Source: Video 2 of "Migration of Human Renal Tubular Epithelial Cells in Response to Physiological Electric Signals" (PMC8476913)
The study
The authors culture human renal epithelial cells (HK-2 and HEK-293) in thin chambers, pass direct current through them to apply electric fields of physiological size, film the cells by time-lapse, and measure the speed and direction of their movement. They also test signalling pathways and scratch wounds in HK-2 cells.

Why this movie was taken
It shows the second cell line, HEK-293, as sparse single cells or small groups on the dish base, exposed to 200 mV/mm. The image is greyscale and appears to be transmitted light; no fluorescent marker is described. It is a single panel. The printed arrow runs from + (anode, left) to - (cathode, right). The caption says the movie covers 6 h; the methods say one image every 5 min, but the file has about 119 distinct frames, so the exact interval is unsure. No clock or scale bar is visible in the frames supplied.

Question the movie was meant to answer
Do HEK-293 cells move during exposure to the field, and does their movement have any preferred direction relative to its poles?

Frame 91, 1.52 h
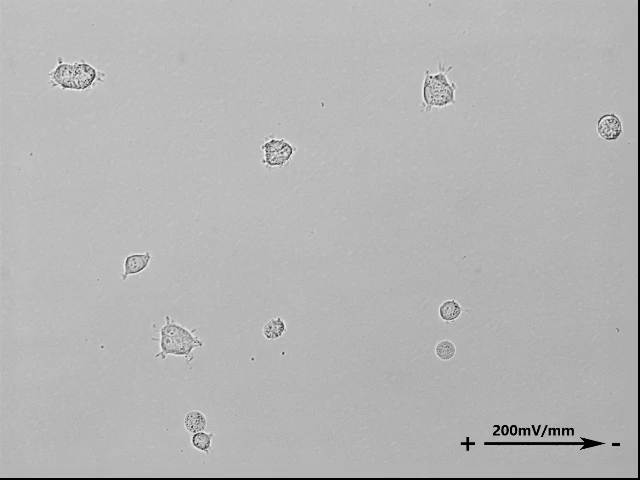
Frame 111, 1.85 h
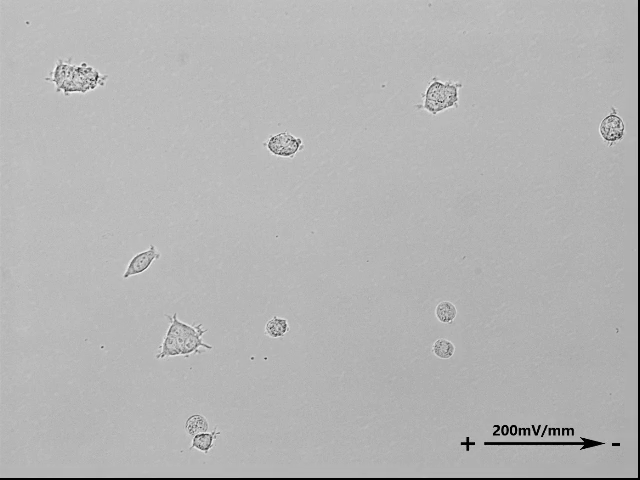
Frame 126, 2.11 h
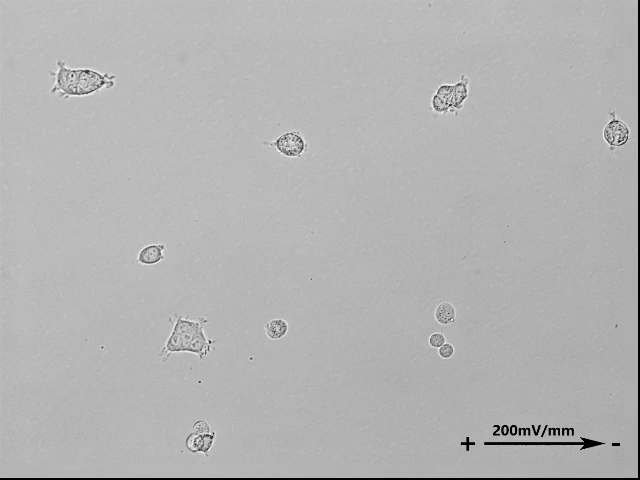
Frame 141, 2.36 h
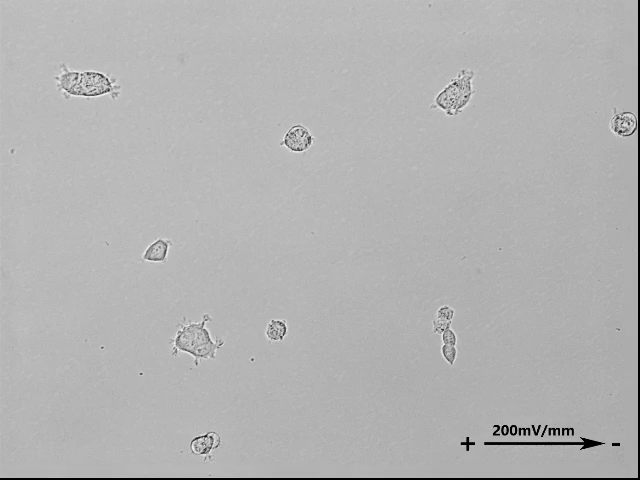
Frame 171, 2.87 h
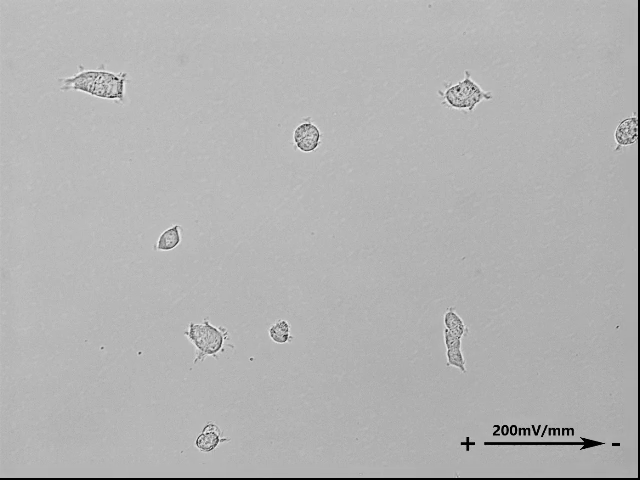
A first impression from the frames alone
Cells and groups of very different size and shape settle to nearly the same cathodal speed, but reach it at different times. Seen: rough centroids from the contact sheets over 2.87-6.00 h give the single teardrop-derived cell about 49 panel pixels of cathodal displacement, the joined group 43, the large upper cell 40 and the upper-centre group 38, so about 12-16 px/h. Getting there differs. The upper-centre group moves at about 12 px/h almost from the start. The joined group starts fastest (about 24 px/h to 1.5 h) and slows. The teardrop-derived cell and the large upper cell lag for over an hour and then speed up. The anode-most cluster (about 4-5 px/h), chain and small round cell do not join. Inference: the field or substrate may set a common ceiling on the rate of front-rear cycling, independent of cell number, while the lag reflects each cell's starting polarity and adhesion. This refines my summary, which ranked cells by total distance and hinted that groups pool traction: late speeds give little sign of a group advantage. A shared passive force is an alternative, but stationary marks, the stationary small cell and visible grip-release cycles argue against it.

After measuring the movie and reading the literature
Four chosen cell clumps only roughly match speed
Four of eight kidney-cell objects tracked, one of them a clump of several cells, drift toward the negative pole at late speeds that cannot be told apart, but the eight as a whole clearly differ, so one movie gives no good sign of a shared top speed.

The tests that would decide this, replicate HEK-293 movies and other field strengths, cannot be run: one HEK-293 movie is supplied. Within it, 4 of 8 tracked objects share a similar late cathodal speed and 4 do not.

The reader's numbers are right for the objects chosen. In 72 distinct images 5 min apart, tracked at full resolution, the teardrop cell, joined group, large upper cell and upper-centre group move at 27.4, 23.4, 21.6 and 20.2 px/h from 2.83 to 5.92 h, or 12-16 panel px/h. Centroid choice and stage drift do not matter.

The others move at 13.9, 9.3, 7.9 and 1.9 px/h, and the pair at 13.9 was on neither of the reader's lists. Shuffling 30-min speeds rejects one speed for all eight (p < 0.001). Four fast objects as alike as these arise in 23-37% of random draws. The movie therefore gives no reason to think that cells in general settle to one rate.

Some results go the other way. The four cannot be told apart late (p = 0.28), and three of them agree closely (21-22 px/h, p = 0.90). Their spread shrinks from 14.8 to 2.9 px/h (p < 0.001), but that rests on the joined group's early burst; without it p = 0.25, and the remaining seven do not converge (p = 0.85). Size does not predict late speed (rho 0.10, n = 8), which eight objects cannot turn into proof of independence. With six steps per object, equality is neither shown nor excluded.

A ceiling is weakly disfavoured: best one-hour speeds reach 44 and 42 px/h in two objects, though such maxima are noisy. Front-rear cycling was not measured, so mechanism is untested.

Different starts are visible: the large upper cell crept until 1.7 h, the teardrop lagged, and the joined group began fast, partly by releasing its rear in one step. Tests within each object are borderline (p = 0.08-0.11); polarity and adhesion as causes are untested. The anode-most object, used as a slow contrast, ran near 20 px/h for 3 h and then stalled.

Five HK-2 cells in the same field spread from -7 to 182 px in 2.5 h, but these are singles of another line.

Supplementary Fig 3 plots these objects with start-to-end arrows and mean rates only. The nearest paper opened concerns how accurately groups follow fields. Ordinary variation with selection is the best reading, at about 75%.

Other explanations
1. A common ceiling on front-rear cycling, independent of cell number (about 8%). FOR: late speeds of 4 of 8 indistinguishable. AGAINST: best 1-h speeds reach 44.1 (c5) and 41.7 (c4) px/h against 28-30 for c1, c2, c3, though these are maxima of noisy windows and c5's holds a rear-release jump; 4 of 8 are slower. UNTESTED: cycling was not measured.
2. On/off switching of a running speed near 20-25 px/h (about 12%). FOR: c3 goes from about 5 to 22 at 1.7 h; c1 runs near 20, then stops. AGAINST: c78 (14) and c9+10 (9) are intermediate; the changes in c3 and c1 do not pass the shuffle test (p = 0.08, 0.37).
3. Passive drag or stage drift (about 2%). AGAINST: fixed specks move under 1 px in x; c6 stays nearly still; c1 reverses.
4. Speed rises with cell number or size (about 3%). AGAINST: no trend (rho 0.10, n = 8); the multi-nucleus c5 and single c4 are both fast. Eight objects cannot prove independence.
Lags: c3 and c4 slow starts are visible, but the tests are borderline. Starting polarity or adhesion as cause is untested.

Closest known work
PMC12193095 (opened in passages) is the nearest opened: a model of cell groups in fields that reviews experiments where directedness rises with group size (MDCK II, MCF10A) and disrupting adhesion raises speed. Same: groups against singles. Different: accuracy, not a shared late speed; no HEK-293.
PMC6679393 (opened in passages): Dictyostelium averages show kinetics of speed and directedness after field onset. Same: time-dependent response. Different: minutes, averages.
PMC9582662 (opened in passages): single osteoblasts range from 2 to 18 um/h. Same: broad individual spread. Different: anodal, clusters excluded.
PMC4675494 (Lalli and Asthagiri 2015) and PMC7779114: tried, not in the open collection; title only, for the first.
Left as new: nothing established; only the similar late speeds of 4 of 8 objects.

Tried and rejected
Stage drift, rejected with fixed specks. Protrusion bias, rejected. First segmentation merged neighbours with the frame border, replaced by seeded tracking. Broken-line fits are descriptive only: positions are serially correlated. My first selection test (74%) ignored that the four are the fastest; the stricter top-four test gives 23-37%. My first draft said that c4's acceleration and the 40 px/h peaks contradict a ceiling directly; c4 does not differ significantly from the other three (p = 0.17-0.26), so this is withdrawn to "points against". Exact nucleus counts not attempted for c1-c3. Nine literature searches found no shared speed plateau of singles and groups; the tool matches titles and abstracts only.

